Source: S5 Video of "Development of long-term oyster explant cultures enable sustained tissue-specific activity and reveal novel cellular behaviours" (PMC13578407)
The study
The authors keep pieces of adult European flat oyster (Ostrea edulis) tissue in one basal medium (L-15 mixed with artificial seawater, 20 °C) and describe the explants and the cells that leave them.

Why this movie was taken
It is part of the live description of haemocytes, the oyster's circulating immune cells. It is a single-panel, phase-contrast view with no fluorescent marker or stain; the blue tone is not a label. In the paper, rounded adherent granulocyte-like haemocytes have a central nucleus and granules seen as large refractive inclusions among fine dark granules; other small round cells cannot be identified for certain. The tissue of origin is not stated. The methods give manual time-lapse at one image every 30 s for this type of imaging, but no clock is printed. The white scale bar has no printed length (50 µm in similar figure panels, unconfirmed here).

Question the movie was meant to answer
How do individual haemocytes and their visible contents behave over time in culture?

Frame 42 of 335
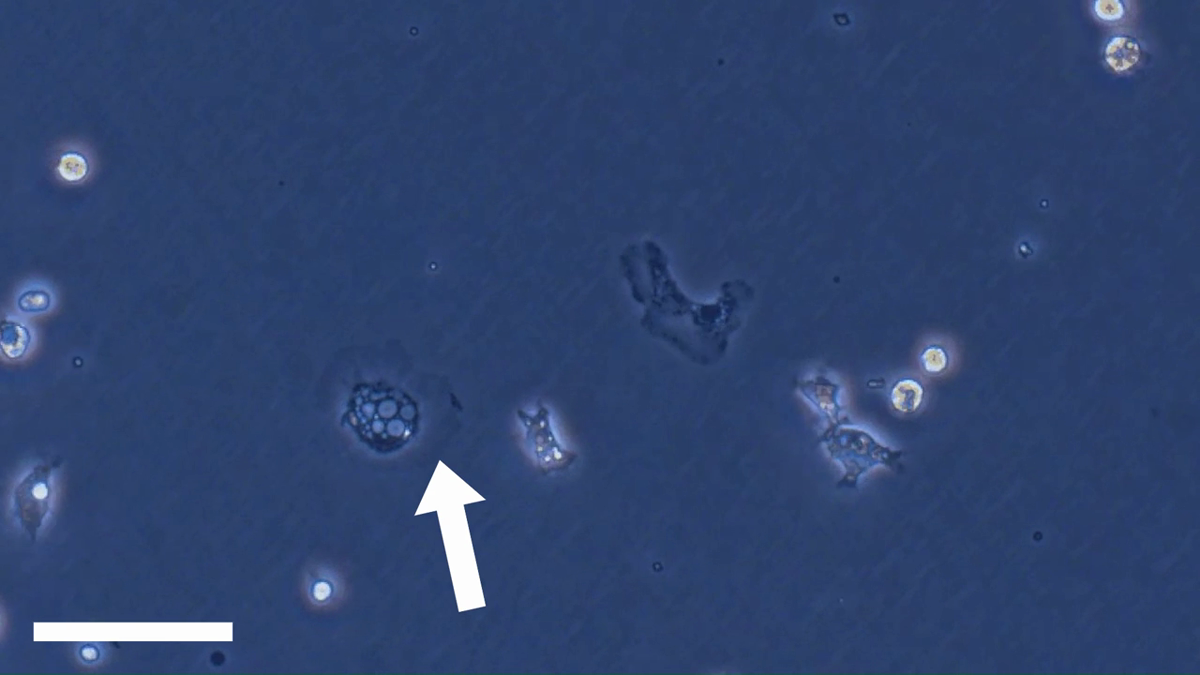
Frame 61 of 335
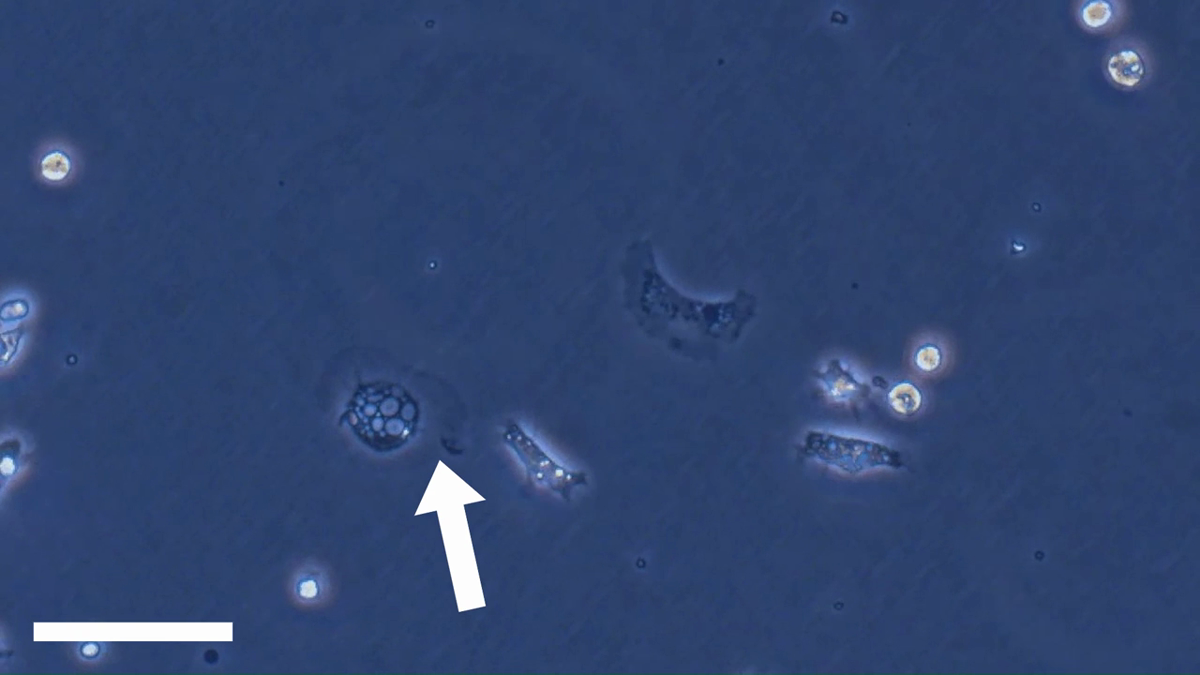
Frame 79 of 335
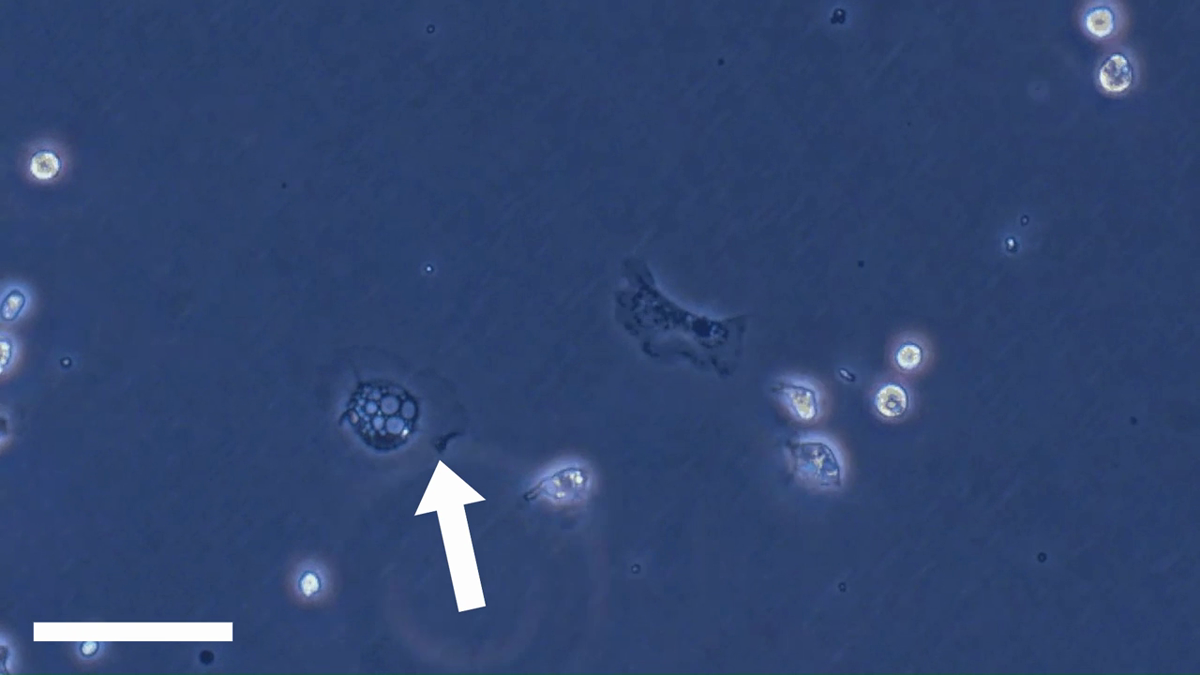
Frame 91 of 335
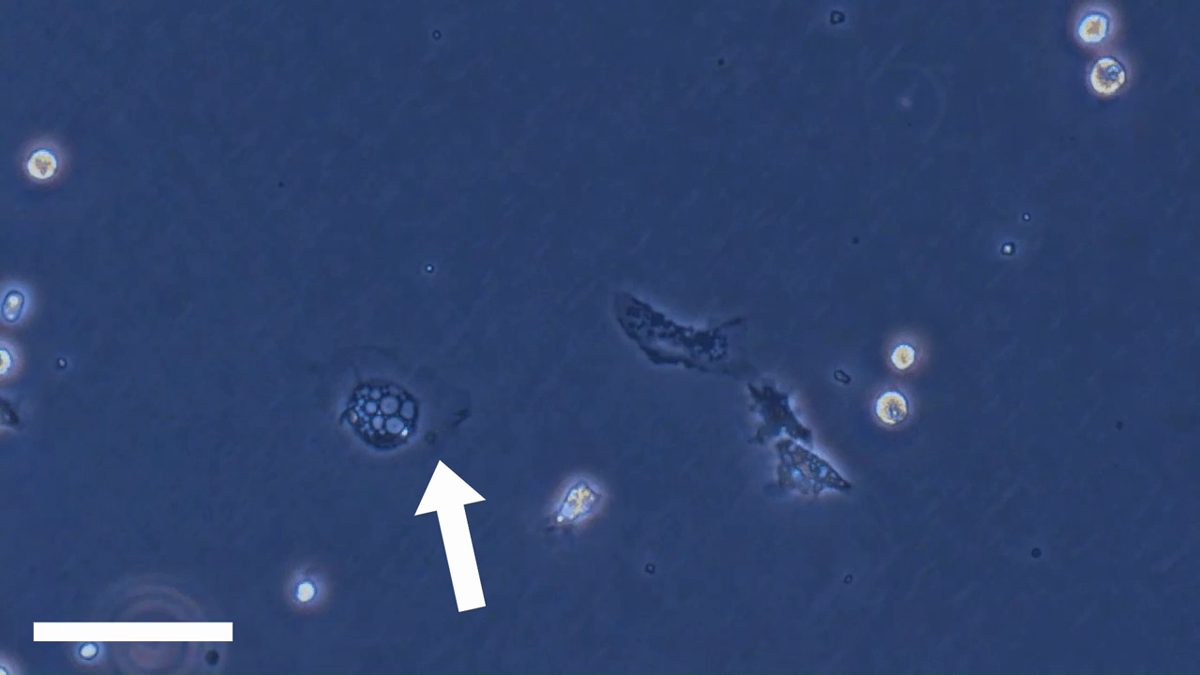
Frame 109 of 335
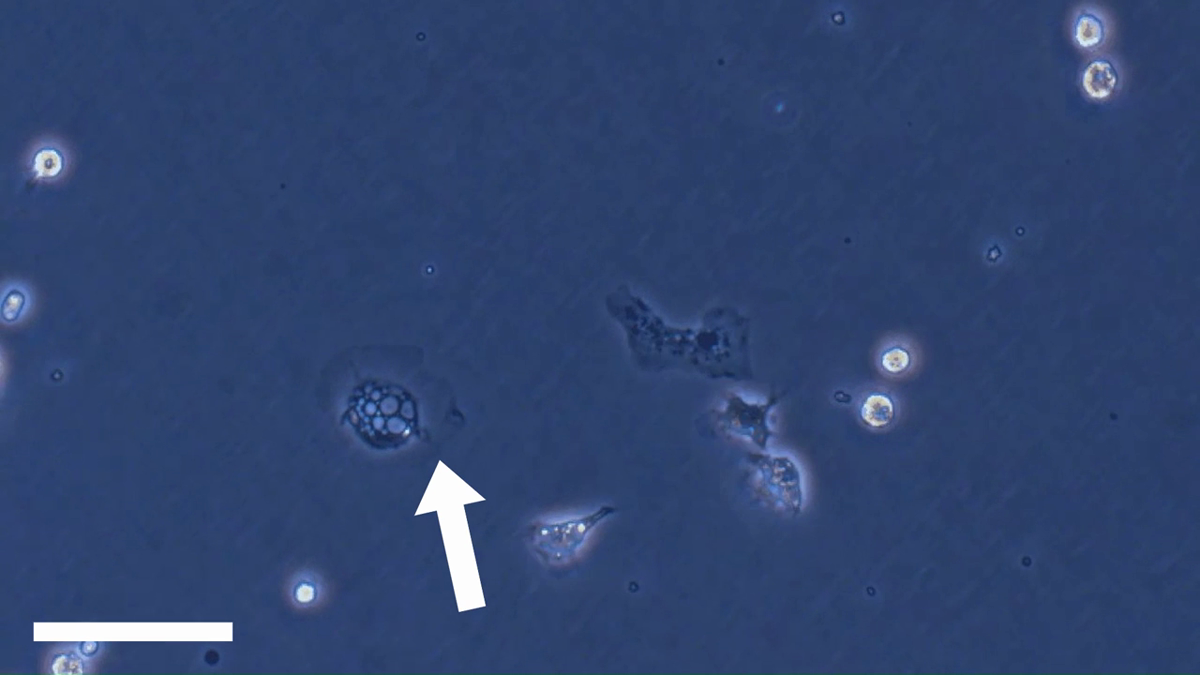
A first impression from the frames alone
Lamellar folds repeatedly become rings that move inward and join the vacuole cluster, probably macropinocytosis. Seen: a fold leaves a small ring near 83 that reaches the cluster by 109. A larger C-shaped fold becomes a complete ring by 180, touches the cluster by 199 and is packed in by 241. A third loop (276) follows the same route by 293-310. Established: curling actin ruffles form macropinosomes in other cells. Inference: at least some clear vacuoles are stored medium rather than digested prey or signs of degeneration. Sealing and ring contents are not shown, and a clear engulfed particle could look similar.

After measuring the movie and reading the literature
Oyster immune cell appears to drink its medium
In one oyster immune cell, two folds of the thin edge each gave a small ring that moved inward and joined the cell's vacuoles, which looks like fluid drinking but was not tested, and the authors already mark it with arrows as likely uptake.

The tests that would show fluid drinking (a tracer, a membrane dye, inhibitors) are not in these data, and the one other informative movie did not clearly repeat the behaviour. What follows concerns one cell.

A haemocyte packed with clear vacuoles stays anchored while its thin lamella ruffles. The first reader said three folds become rings that join the vacuole cluster. Two of three do by eye; one of three passes an objective test while free.

That one is the second event. A dark dot becomes an open C at file frames 164-169 and a complete ring at 173. A closed-ring detector scores 0.3-0.5 on the C and 8.4-11.5 for six acquisitions, against an empty-area maximum of 0.7 and 4.9 for any other shape in that zone. The ring keeps a radius of about 8 pixels, moves inward about 16 pixels, touches the cluster at 199 and is packed in by 241-246. Its lumen starts slightly darker than its surroundings, soon matches them, and brightens after joining.

The first event is weaker: a looped fold leaves a small ring at 83 that joins by 109-117, but it scores no higher than ordinary ruffles and looks dark inside. The third loop collapses into a wedge before joining. Another loop at 104-109 vanishes.

The 335 frames hold only about 78 acquisitions, so closure took about a minute or less if the nominal 30 seconds applies.

Macropinocytosis is the best reading, about 70%. Fibroblasts in phase contrast show the same order of C-shaped ruffle, closure and inward migration, though their macropinosomes are described as phase-bright. A clear particle or a fold that never seals remains possible. Sealing, contents and fusion are untested, and the origin of the vacuoles already present at frame 1 is unknown.

Sampled haemocytes in mmc6 ruffle without a clear fold-to-vacuole sequence; one tiny ring is ambiguous. A second spread cell in the main movie shows none in 16 frames.

The source paper already reports this: S5 shows 'membrane-associated uptake events likely demonstrating accumulation through endocytosis', and arrows mark both good events. The passages read do not name macropinocytosis, and the mechanism is left unresolved. No figure could be viewed. A limited search found ruffles, vacuolated cells and phagocytosis in bivalves but no matching live sequence. What is added is a finer name and timing for a reported event in one cell.

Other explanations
Phagocytosis of a clear or soft particle, about 15%: for, a transparent object could look like a ring, specks occur in the field, and the event 1 ring is dark inside. Against, no round object precedes the open C at 164-169.
Ring-shaped ruffle or dorsal fold that never seals, about 11%: for, sealing cannot be seen, and the 104-109 loop and event 3 collapsed. Against, event 2 keeps a closed outline for 6 acquisitions and joins as a discrete body.
Intracellular swelling or degenerative vacuole, about 3%: against, the ring starts from a fold at the outer lamella and stays 8-8.5 px in radius while free.
Drift, compression or arrow overlay, about 1%: score far above null, arrows do not cover the rings, cluster stays in place by eye; a clean drift test is missing.

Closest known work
Nearest: PMC13578407 (source; opened): the same events, called likely endocytosis. Left as new: only the finer name, the stage order and timing, and the lumen measurement for one ring.
PMC4689489 (opened by keyword): fibroblast phase-contrast time-lapse; ruffle to C to ring to migration. Same sequence; mammalian, growth-factor stimulated, quantified.
PMC7918069 (opened by keyword): Mytilus haemocytes show membrane ruffles, and bivalve cells take up particles by endocytic/phagocytic routes; no fold-to-vacuole movie in passages read.
PMC7269103 (opened by keyword): C. gigas hyalinocytes 'packed with vacuoles' in TEM; origin not followed.
PMC12064177 (opened by keyword): C. gigas vesicular and macrophage-like cells, endocytosis transcripts; no live uptake in passages read.
PMC7171069 and PMC7278372 (opened by keyword): bead/Vibrio phagosomes and nanoparticle toxicity in bivalve haemocytes; searched words absent.
PMC5962816 (abstract only): dextran macropinosomes live in Drosophila embryos.

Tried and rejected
Fixed-guess ring fits: null included cells and several fits locked onto neighbouring edges, so not used as significance. Second null and drift test: no output. Sector closed-ring search with empty-area null replaced the first. Event 3 as a third ring: rejected. Repeat in mmc6: not found, one ambiguous tiny ring. Central spread haemocyte: no clear ring in 16 frames. Figure 3: not available. Dextran, dye and inhibitor tests: cannot be run on this data.

